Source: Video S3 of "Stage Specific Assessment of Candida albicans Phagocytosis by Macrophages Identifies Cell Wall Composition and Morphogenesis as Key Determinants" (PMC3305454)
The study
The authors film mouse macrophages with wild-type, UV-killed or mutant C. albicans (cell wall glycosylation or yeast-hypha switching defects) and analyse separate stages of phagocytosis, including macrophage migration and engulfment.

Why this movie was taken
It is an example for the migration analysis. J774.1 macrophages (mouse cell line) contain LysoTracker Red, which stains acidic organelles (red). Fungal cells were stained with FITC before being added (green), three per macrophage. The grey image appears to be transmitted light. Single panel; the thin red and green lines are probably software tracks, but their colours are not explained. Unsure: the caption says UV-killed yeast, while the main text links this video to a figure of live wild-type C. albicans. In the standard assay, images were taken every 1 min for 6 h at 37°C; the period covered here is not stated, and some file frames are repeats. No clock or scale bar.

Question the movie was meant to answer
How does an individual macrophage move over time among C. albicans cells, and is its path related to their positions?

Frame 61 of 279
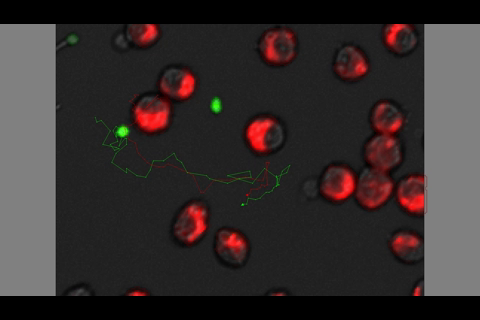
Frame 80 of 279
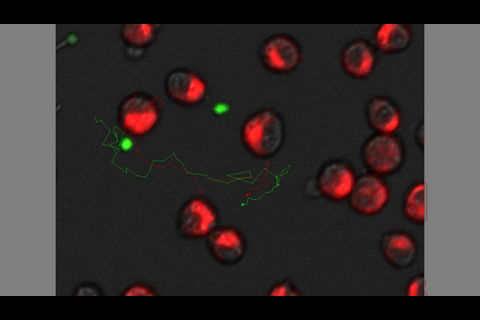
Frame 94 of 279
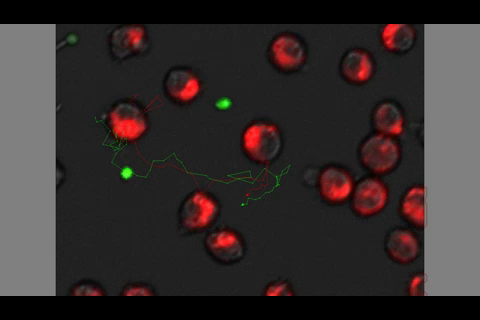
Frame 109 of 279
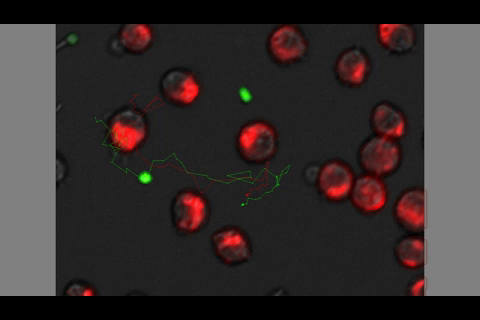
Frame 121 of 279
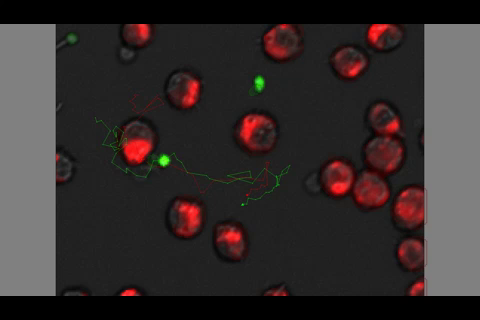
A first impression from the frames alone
The yeast running ahead could be Brownian motion rectified by an advancing cell. Seen: the two bright yeasts are unanchored, wobble and pivot even with no macrophage visibly touching them, while the filamented fungus stays fixed. Established knowledge: Stokes-Einstein diffusion for a non-adherent particle a few micrometres wide gives displacements of order micrometres, and substantial rotation, per minute; the notes did not consider this. But the bright yeast's steps from about 87 to 161 nearly all go forward, too persistent for free diffusion alone. Inference: the macrophage may act as a moving wall that blocks backward steps, so random motion becomes net flight without any push, tether or fungal response.

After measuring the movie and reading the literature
Loose yeast's run ahead of a macrophage
In one filmed chase, a yeast that jiggles as much as a loose particle should moved about twice as far as the macrophage behind it; the cell body acting as a moving wall cannot explain this, and although a protrusion touched the yeast in the second half of the run, in the first half it mostly moved with no visible contact, so the cause stays open.

Yeasts resting on glass should jiggle. The first reader proposed that this jiggling, blocked from behind by an advancing macrophage, becomes a flight. The evidence is one chase in one movie.

The jiggling is real. After repeated frames are removed, 62 images remain. The pursued yeast first wanders 8.8 px per image without persistence; a static fungus shows 0.65 px of noise. At an inferred 0.45 um/px this is about 4 um/min, near the Stokes-Einstein estimate with an assumed near-wall factor. The comparison yeast stayed in place, turning, for about 16 images and then came loose and moved 6.9 px per image, mostly far from any visible protrusion. Loose yeasts also wobble in 2 of 2 other movies opened.

The run is also real. Over u18-37 (frames 80-171) steps persist (cosine 0.53; p=0.0005 against an isotropic walk, window chosen after seeing it), and 14 of 18 steps to u36 go forward.

The cell body as a moving wall is not the main cause. It is at contact distance in only 2 of 18 run steps, and the yeast advanced 117 px against about 62 px for the cell's centre. A homing wall at that speed reaches the distance in at most 0.01% of simulations.

Nor does protrusion contact explain the whole run. Images show a lengthening protrusion with the yeast at or near its end from about u29, and 7 of 8 steps at u29-37 start in contact. But at u20-29 only 2 of 9 do, and two thirds of that advance was made without visible contact. Over u18-36 contact steps carry 57 of 118.5 px. Outward steps are larger in contact over the whole track (+4.6 against 0.0 px, p=0.03) but not within u18-37 (p=0.55) or u30-47 (p=0.90), and a passive reflecting wall predicts a similar contact value. So pushing and rectification by the protrusion tip are not separated; a tip-speed wall succeeds in 12-21% of generous simulations. The first half may be chance: the comparison yeast also made a 49 px excursion out of contact.

The paper shows this event in Fig 1 as sensing and homing and does not analyse fungal movement. The nearest paper opened reports neutrophils pushing zymosan outward by about 1 um. Left as new is a single, longer, partly contact-free run by a macrophage's target. Seen: wobble, run, protrusion, backward step. Untested: force, adhesion, depth, unseen thin protrusions. Inert beads and faster imaging would decide.

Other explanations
(a) Diffusion rectified by the advancing CELL BODY (first reader), as main cause: about 8%. For: measured wobble of 3-4 um/min (inferred scale) fits Stokes-Einstein near a surface, 3.6-4.0 (near-wall factor assumed); outward bias is absent at gaps >7.5 px (-1.0, n=14). Against: body gap <=4 px in only 2 of 18 run steps, carrying 4 of 118.5 px; a homing disc at the body's net speed of 3.4 px/min reaches 117 px in <=0.01% of 20,000 runs; forward progress continues at u20-29 with little contact, which leans towards the reader's own refutation condition.
(b) Diffusion rectified by the PROTRUSION TIP: about 30%. A disc at 6.5 px/min gives distance and persistence together in 12-21% of runs; it is wider than the real tip, so generous. The mask-driven simulation gave <=0.8% but has no positive control.
(c) Chance run of a free yeast, followed by the macrophage: about 10% for the whole run (p=0.0005), more likely for u20-29 alone. Yeast B also made a 49 px net excursion out of contact (p=0.018), so free yeasts here can make fairly straight excursions.
(d) Bulk flow: about 5%. A-B step correlations 0.16 and 0.01, although both drift right over u17-31.
(e) Stage drift, splice or tracking error: <2%. (f) Active yeast motility: <1% (established knowledge: no motility organ).

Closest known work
Nearest opened: PMC3029235 (passages). Neutrophils push an adherent zymosan particle outward 1.03 +/- 0.3 um before engulfing it, against 0.12 um for antibody-coated targets. Same: yeast-type target driven outward by a protrusion. Differs: neutrophil, adherent target, about 1 um, no chase. Left as new: one macrophage event in which a loose yeast moves about 50 um (inferred scale) ahead before uptake, with visible contact for only part of the way.
PMC3791455 (passages): J774.1 filopodia hold surface-bound E. coli and a lamellipodium lifts them. Same: cell line, protrusions handle the target before uptake. Differs: sessile bacteria, no forward run.
PMC2518865 (abstract only): virus particles carried along protrusions towards the cell; resembles only the backward step.
PMC5715939 (abstract only): J774.1 migration in C. albicans biofilms; target movement not mentioned there.
PMC3305454: source, opened.

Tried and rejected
My first draft said the run mostly happens in contact; a check contradicts this (57 of 118.5 px) and I withdrew it. First gap measurement rejected: yeast rims counted as macrophage; redone in a check. The centroid distance of 62 px still comes from a check. Mask-driven simulation given little weight: no positive control, and a non-diffusing particle also failed. Common-flow correlation negative. S1: outward +0.65 +/- 0.17 px within 6 px of an edge, +0.07 +/- 0.18 at 10-16 px; a reflecting edge, or loss of captured yeasts from the tracks, could produce it. S2 speaks against: +0.63 +/- 0.55 within 6 px and -1.36 +/- 0.66 at 16-25 px. S1 tracking kept only isolated yeasts and carries 1.9 px frame drift.

